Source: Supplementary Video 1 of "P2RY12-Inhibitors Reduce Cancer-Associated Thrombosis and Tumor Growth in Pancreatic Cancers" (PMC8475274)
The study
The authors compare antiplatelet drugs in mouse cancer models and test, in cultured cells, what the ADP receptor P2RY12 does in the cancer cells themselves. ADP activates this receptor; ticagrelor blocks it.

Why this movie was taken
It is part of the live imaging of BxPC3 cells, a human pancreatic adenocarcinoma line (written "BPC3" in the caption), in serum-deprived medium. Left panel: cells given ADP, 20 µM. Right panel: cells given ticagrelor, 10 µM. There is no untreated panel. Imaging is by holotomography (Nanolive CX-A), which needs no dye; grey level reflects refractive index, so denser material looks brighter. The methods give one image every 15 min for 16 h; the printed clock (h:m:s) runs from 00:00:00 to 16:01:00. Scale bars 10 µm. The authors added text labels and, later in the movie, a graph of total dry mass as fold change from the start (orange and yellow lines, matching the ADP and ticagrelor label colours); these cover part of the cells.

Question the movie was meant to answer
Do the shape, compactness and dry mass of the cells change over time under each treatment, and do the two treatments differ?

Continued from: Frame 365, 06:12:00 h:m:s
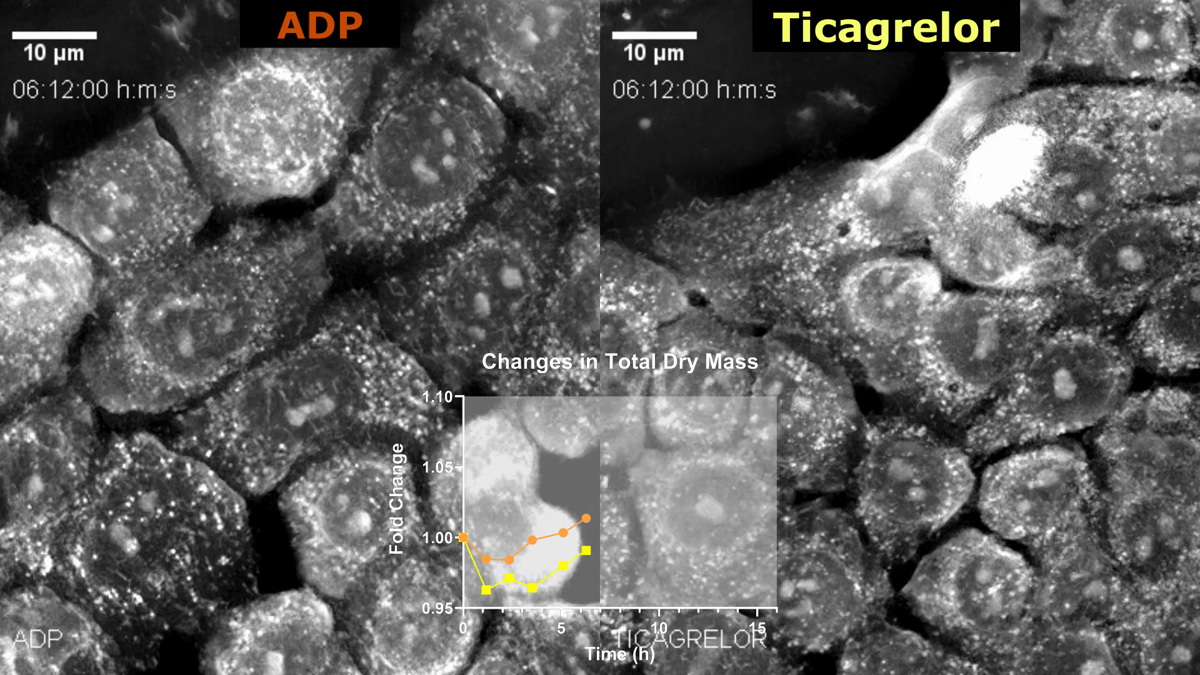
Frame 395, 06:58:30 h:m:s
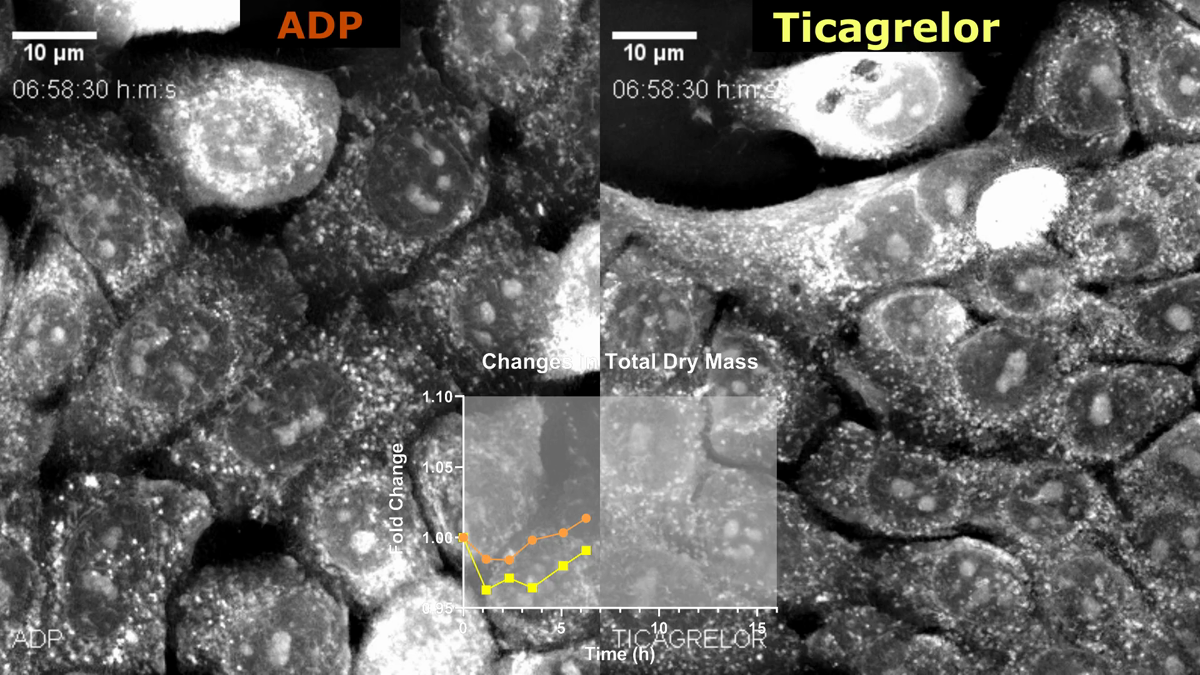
Contraction and respreading keep alternating under both treatments, probably as actomyosin tension competes with adhesion. Under ticagrelor, the border cell holds its broad sheet until 6:43, then draws it into a dense, inward-curving band by 6:58. Just inside that border lie two closely apposed nuclei, possibly within one cell; the two rounded cells behind them stay separate and flatten. A dense, vacuole-bearing cell enters the bare area, rounded at 6:43 and tapered with a long extension at 6:58; its intact nucleus and nucleoli argue against mitosis. Below the border, compact cells flatten and close the clefts between them, so contacts re-form. The very dense body has now lasted about 93 min without cleavage, so death or mitotic delay remains possible.

Under ADP, the two joined lobes are gone by 6:27: a granular cell lies where one was and thin cytoplasm where the other was, as expected if daughters flatten, though I cannot follow the second. At the lower margin another cell rounds by 6:43 into a granular ball about 17 µm across without a clear nucleus, perhaps entering mitosis. The upper cell compacts around an intact nucleus while central cells extend thin margins.

The graph gains no point, so the mass comparison is unchanged.

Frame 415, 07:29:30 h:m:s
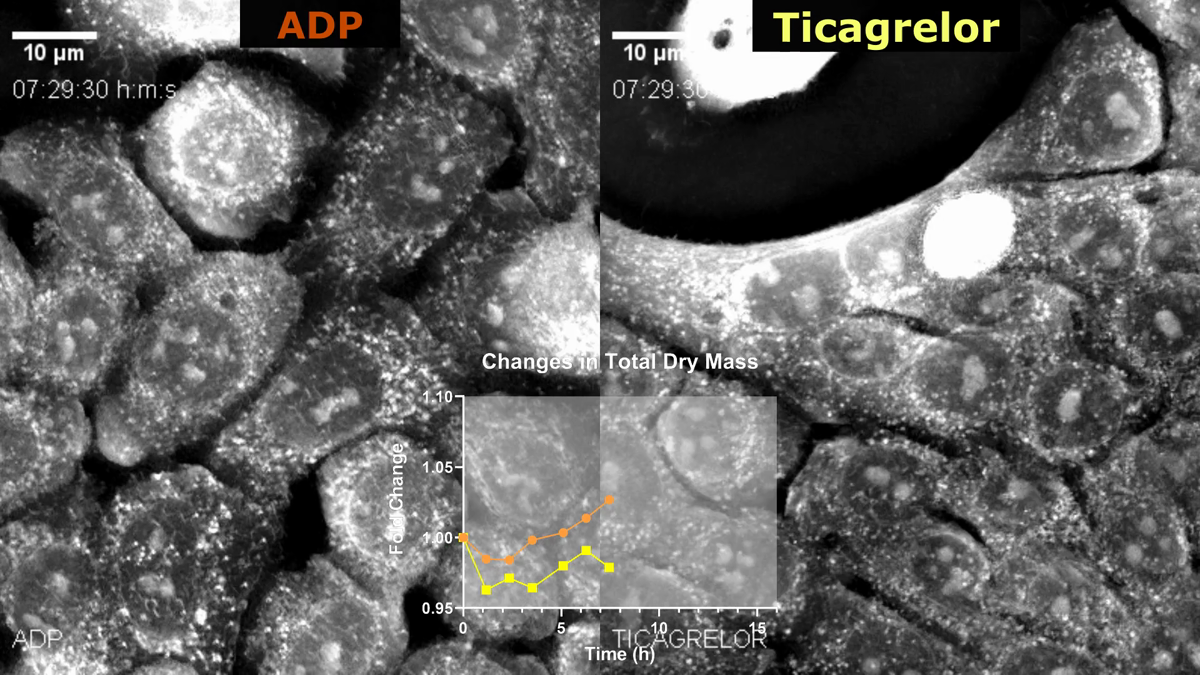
Under ticagrelor, the vacuole-bearing cell retreats from the bare area. By 7:14 it is a dense column reaching the field edge, and by 7:29 a dome still holding a vacuole, probably after adhesions released and its cortex contracted. The border cell resists: its edge becomes a smooth arc lined with fine parallel fibres, fitting actomyosin under tension. Its two closely apposed nuclei share that margin, so a binucleate cell remains possible. The very dense body has now lasted about two hours without cleavage or fragmentation.

Under ADP, the ball at the lower margin probably divides. By 7:14 a smaller, very dense body about 11 µm across is joined to another at the field's edge, and by 7:29 neither remains, as if the daughters flattened or moved out; the edge hides one of them. Central cells meanwhile withdraw thin margins into sharply outlined ovals and clefts widen, so compaction still occurs in both fields.

Near 7.4 h, dry mass rises to about 1.025 with ADP but falls to 0.98 with ticagrelor, so my statement that ticagrelor had gained at least as much since 3.5 h no longer holds. The dense cell moving toward the field edge could contribute to that single drop.

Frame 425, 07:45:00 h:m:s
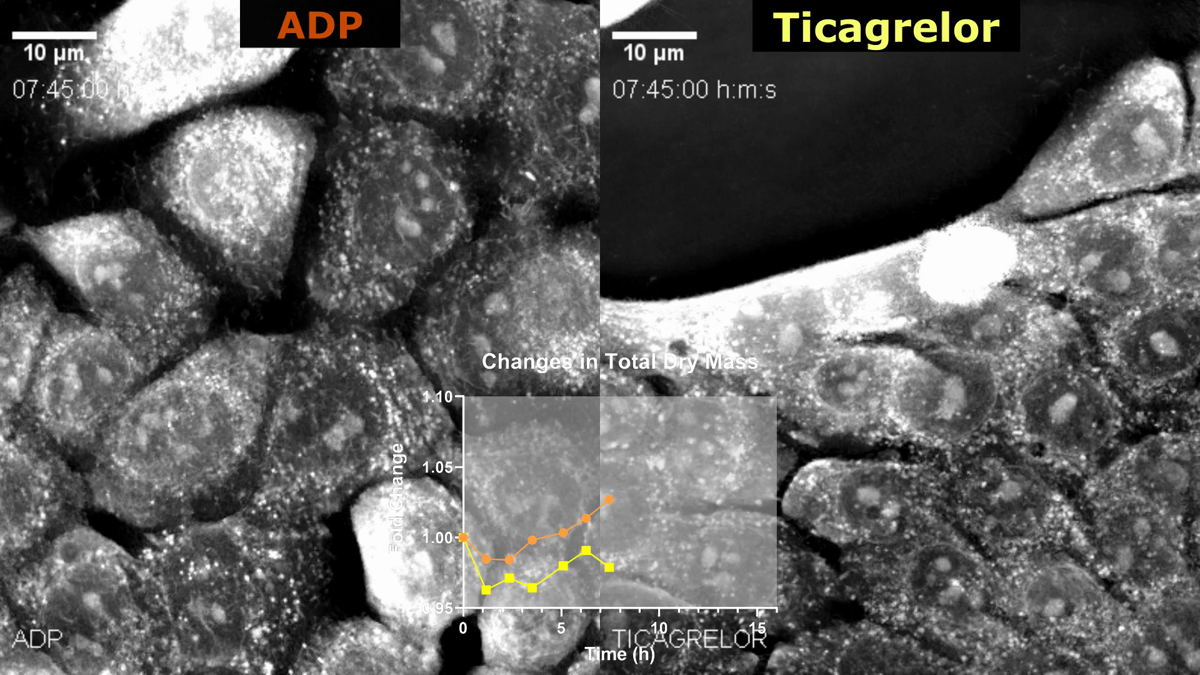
Under ticagrelor, contraction now wins along the bare area. The border cell withdraws, and its broad arc becomes a straighter, much denser band within 15 min, as expected if an actomyosin cable shortens between its anchors and piles cytoplasm behind it. One of its two nuclei still shows a clear nucleolus; the other is masked by the thickened cytoplasm. The vacuole-bearing dome has almost left the view, so cell traffic is real here and could lower the measured mass if the graph covers only this area. The very dense body, after about 2 h 20 min, now sits at the retracting margin, still without cleavage or fragmentation.

ADP cells contract just as visibly. One at the upper margin and one lower down become very dense, and clefts widen around several others. The rounded upper cell turns angular while keeping its nucleus, and the dense cell near the inner margin flattens to reveal nucleoli.

The graph adds no point, so this brightening cannot be read as growth.

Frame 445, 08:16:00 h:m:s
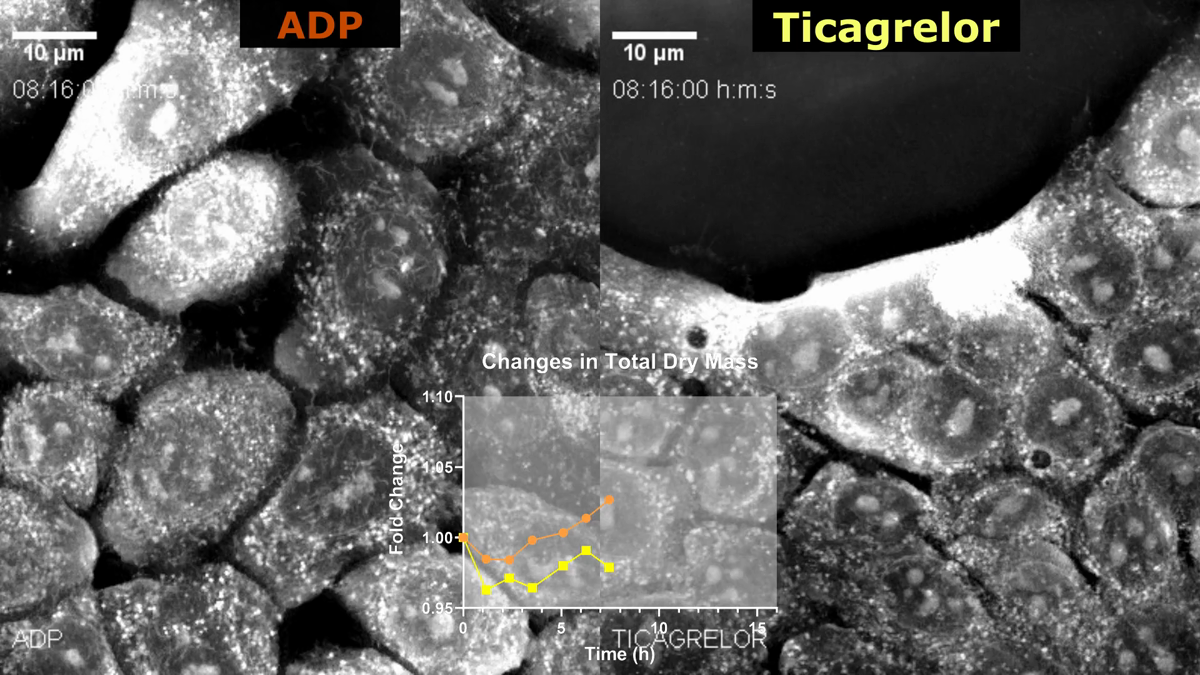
Under ADP, most of the latest compaction proves to be reversible contraction, probably cortical actomyosin relaxing as adhesion recovers. The dense cell at the lower margin flattens within 15 min. The one at the upper margin flattens too, then draws into a tapered, dense shape by 8:16, with an intact nucleus and nucleolus that argue against mitosis. The angular cell beneath it extends a thin veil at 8:00, nearly meeting its neighbours, then retracts into a compact oval; the broad cell below also withdraws. The gap between them reopens, edged with fine threads that are probably retraction fibres.

Under ticagrelor, the bare area widens as the tapered cell on its far side rounds and pulls away. The border band stays dense and sags inward, as expected of a cable under load. The very dense body now blurs into that band, still without visible cleavage or fragmentation. Small, low-index vacuoles appear in nearby cells whose nuclei remain intact.

The graph adds no point.

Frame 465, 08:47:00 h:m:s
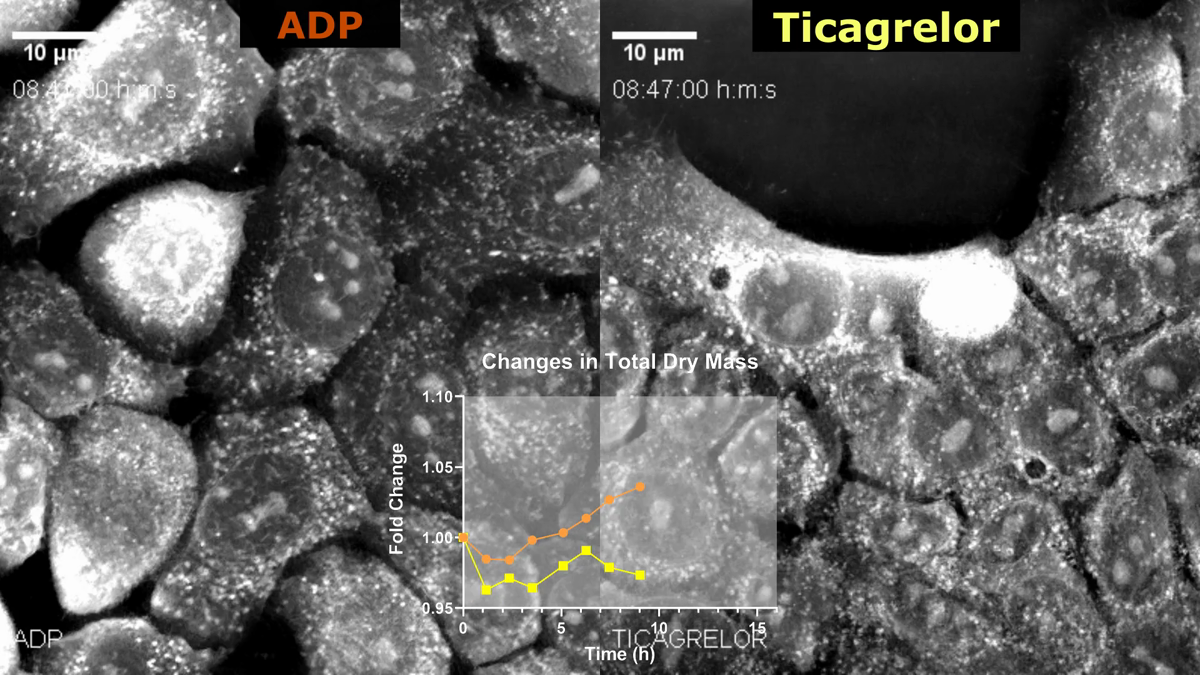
The two populations now diverge in measured mass. At the 9 h point, plotted slightly ahead of the clock, ADP reaches about 1.035 while ticagrelor slips to about 0.975, its second fall in a row. My earlier view that the gap was about what it was at 1.2 h no longer holds: it has nearly tripled since then. Net biosynthesis under ADP fits, but cell traffic and the lack of an untreated panel still limit attribution.

Shape does not track mass. Under ADP, the tapered upper cell flattens and the compact oval beneath it becomes squarish, then a denser dome with its nucleus partly masked; this could be contraction or early mitosis. Its neighbours spread into the gap below it.

Under ticagrelor, a thin sheet re-covers one flank of the bare area, the far cell flattens and clefts behind the border close, so spreading persists. The very dense body now stands out as a smooth sphere, uncleaved after more than three hours and only about 10-11 µm across. That favours a shrunken, dying cell over normal division; a cell arrested in mitosis would probably be larger, like the ball of about 17 µm that divided in this field.

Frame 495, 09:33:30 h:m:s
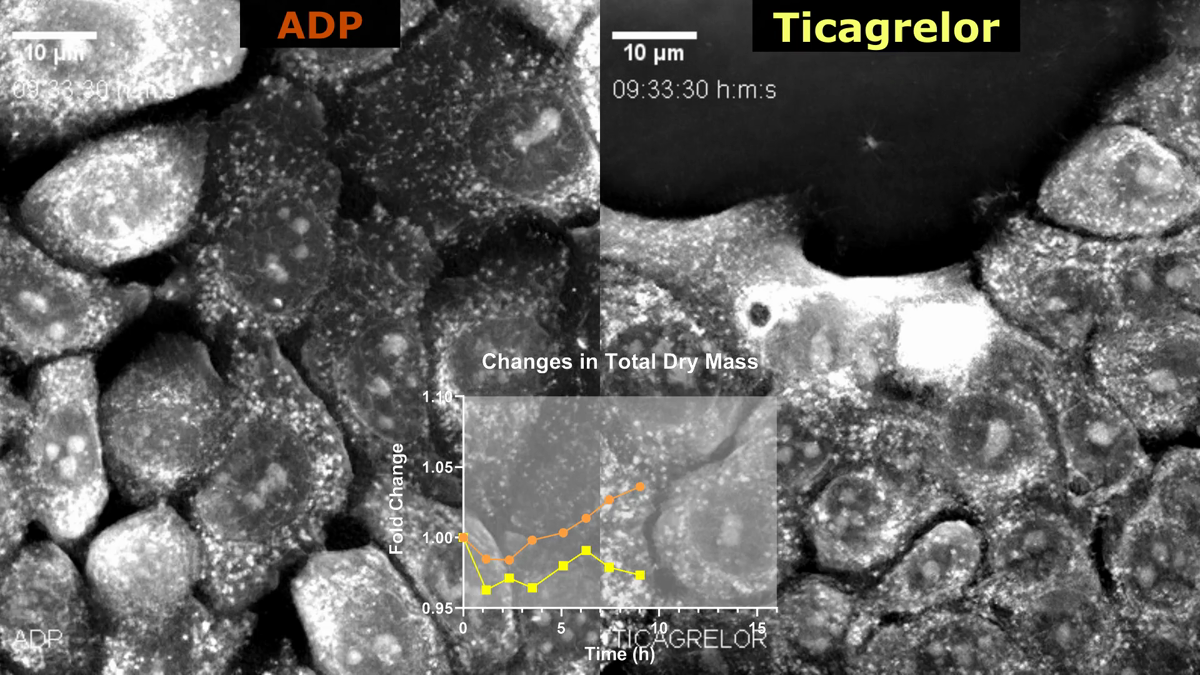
A cell in the ADP field most likely completes mitosis. The broad granular cell near the outer margin, already without a clear nucleus or nucleoli at 8:47, rounds into a dense ball by 9:02. By 9:18 two very dense, similar-sized bodies occupy its place, and by 9:33 both are dimmer and flattening, as daughters do when they rebuild adhesions. I did not resolve the chromosomes or the cleavage itself. The upper dome, which I thought might be entering mitosis, instead partly flattens around an intact nucleus and nucleoli, rounds again and tapers, so it was contracting. Its central neighbour pushes a thin margin into the cleft beside it.

Under ticagrelor, the border cell extends a ruffled veil at 9:02, shortens into a smooth arc by 9:18 and covers one flank again by 9:33, probably still alternating actin protrusion with contraction. The far cell compacts with its nucleus intact. The very dense sphere becomes blocky but does not cleave, so arrest or death remains possible.

The graph adds no point.

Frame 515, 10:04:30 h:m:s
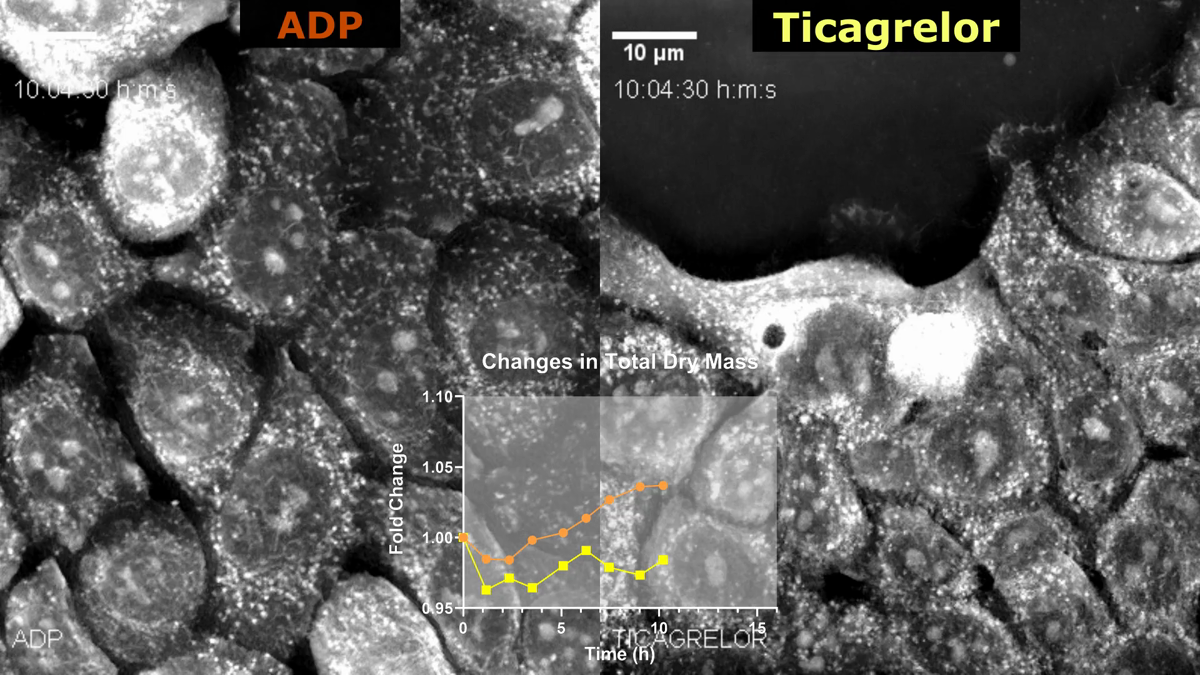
Spreading prevails over contraction in much of both fields, probably as cortical tension eases and adhesions re-form. Under ADP, the narrow dense cell and rounded cells near the outer margin flatten, revealing nuclei and nucleoli, and a neighbour pushes a thin, granule-poor margin into the cleft above it. The upper dome does the opposite: it is squarish at 9:49 and a very dense oval by 10:04. Its nucleus and nucleoli stay visible throughout, so this is again contraction, not mitosis.

Under ticagrelor, the border cell's dense band thins into a broader, smooth arc, and its paired nuclei show more clearly. The far-side cell sends a tapered protrusion with a ruffled tip along the bare area. The very dense body rounds up again, uncleaved after more than four hours, which makes normal mitosis still less likely.

Near 10.2 h, ADP mass plateaus at about 1.035 while ticagrelor recovers to about 0.985. The gap narrows slightly, so ticagrelor's two falls were not the start of steady loss.

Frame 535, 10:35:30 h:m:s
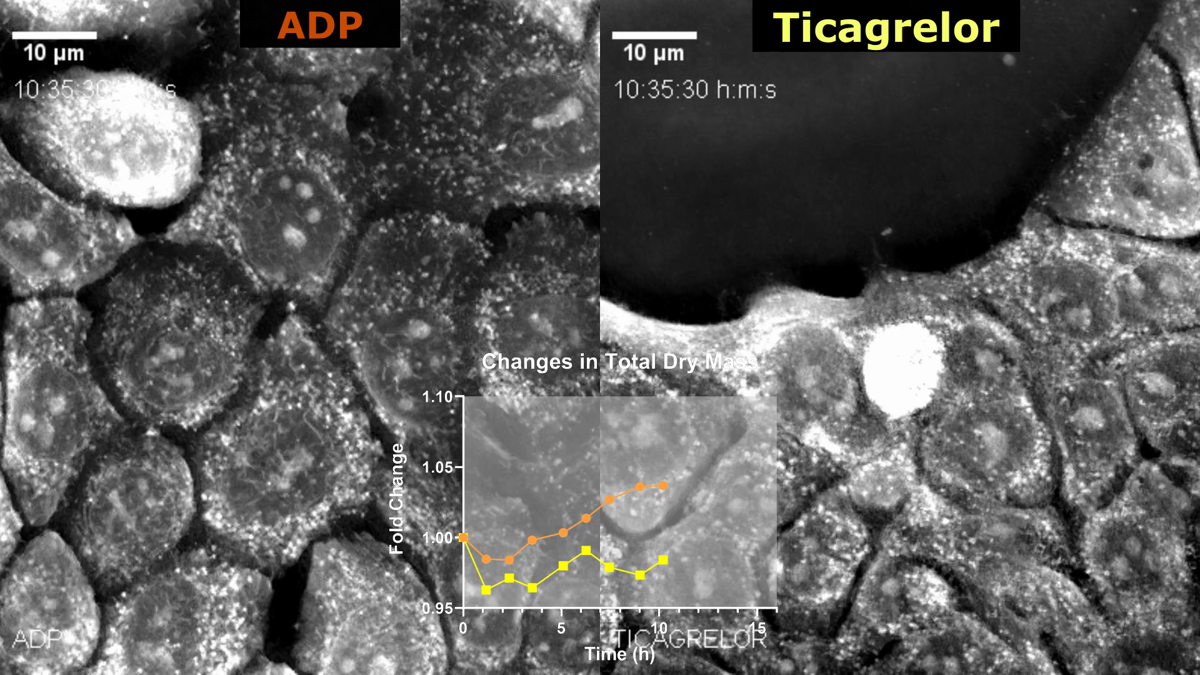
Cells on the far side of the ticagrelor bare area now give up exploring it, probably because cortical tension pulls the margin smooth. The far-side cell's ruffled protrusion thins to a few strands by 10:20 and is gone by 10:35, while a thin, granular sheet advances next to the border cell's dense band, so retraction and spreading continue side by side. A round vacuole beside the paired nuclei shrinks within 15 min and is nearly gone by 10:35, as expected if a fluid-filled endosome empties or fuses. The very dense body becomes a smooth oval with a clearer cleft around part of it, so it may be a separate, weakly attached cell; it still has not cleaved.

Under ADP, the upper dome turns and widens but stays dense, with nucleoli visible. The cell beneath spreads a thin margin by 10:20, then rounds up around an intact nucleus, and nearby clefts widen: reversible contraction again.

The graph adds no point.

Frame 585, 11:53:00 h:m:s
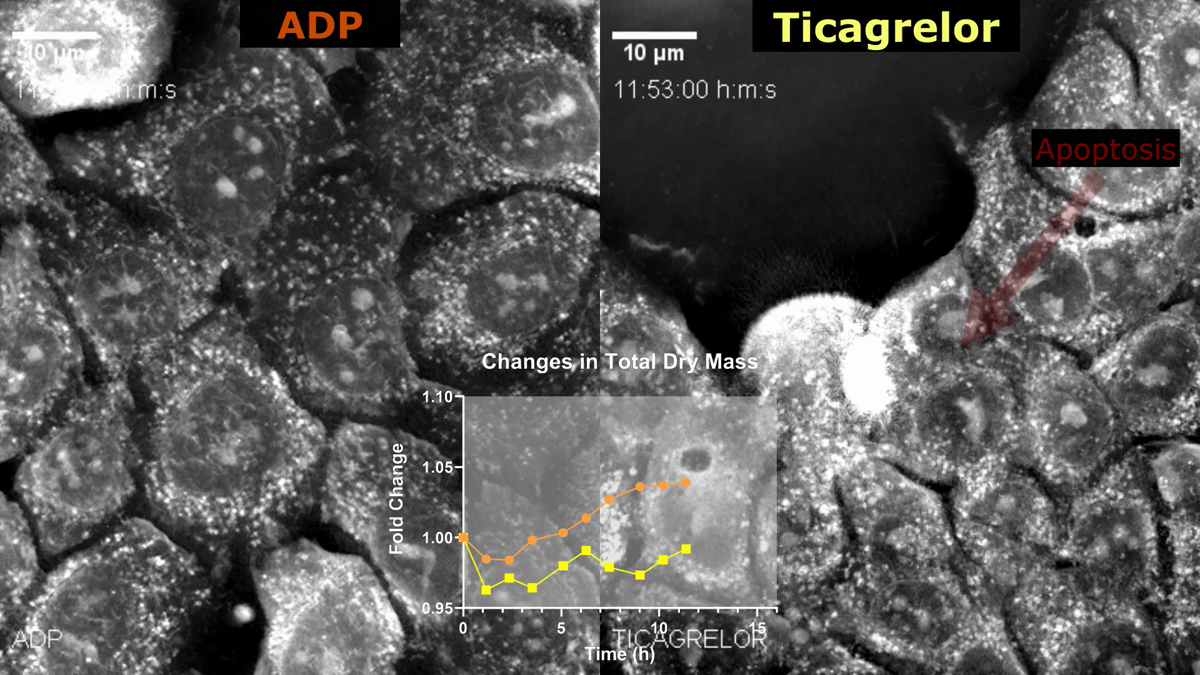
Beside the very dense body, the ticagrelor border cell loses its hold on the bare area, probably as its actomyosin cable contracts and adhesions release. Its band thickens by 11:06, when its nuclei are no longer visible, and becomes a granule-filled dome by 11:22, fringed with fine threads that are probably retraction fibres. The dense body narrows from about 10 µm wide to about 6 µm by 11:53, an elongated, saturated mass against the dome, still uncleaved. The authors now mark "Apoptosis" here, which fits the death I left open, but the arrow tip lies nearer a cell whose nucleus and nucleolus look intact, and I see no clear fragmentation or blebbing. Cells on both flanks meanwhile advance granular sheets, so neighbours remain motile.

Under ADP, the upper dome rounds and moves toward the field edge, while the cell beneath spreads, retracts and meets its neighbours again. Curved threads lie across several nuclei whose outlines and nucleoli stay intact, so they are more probably mitochondria above or below the nucleus than condensing chromatin.

Near 11.4 h, ADP mass is about 1.04 and ticagrelor about 0.99: local collapse, but no sustained mass loss.

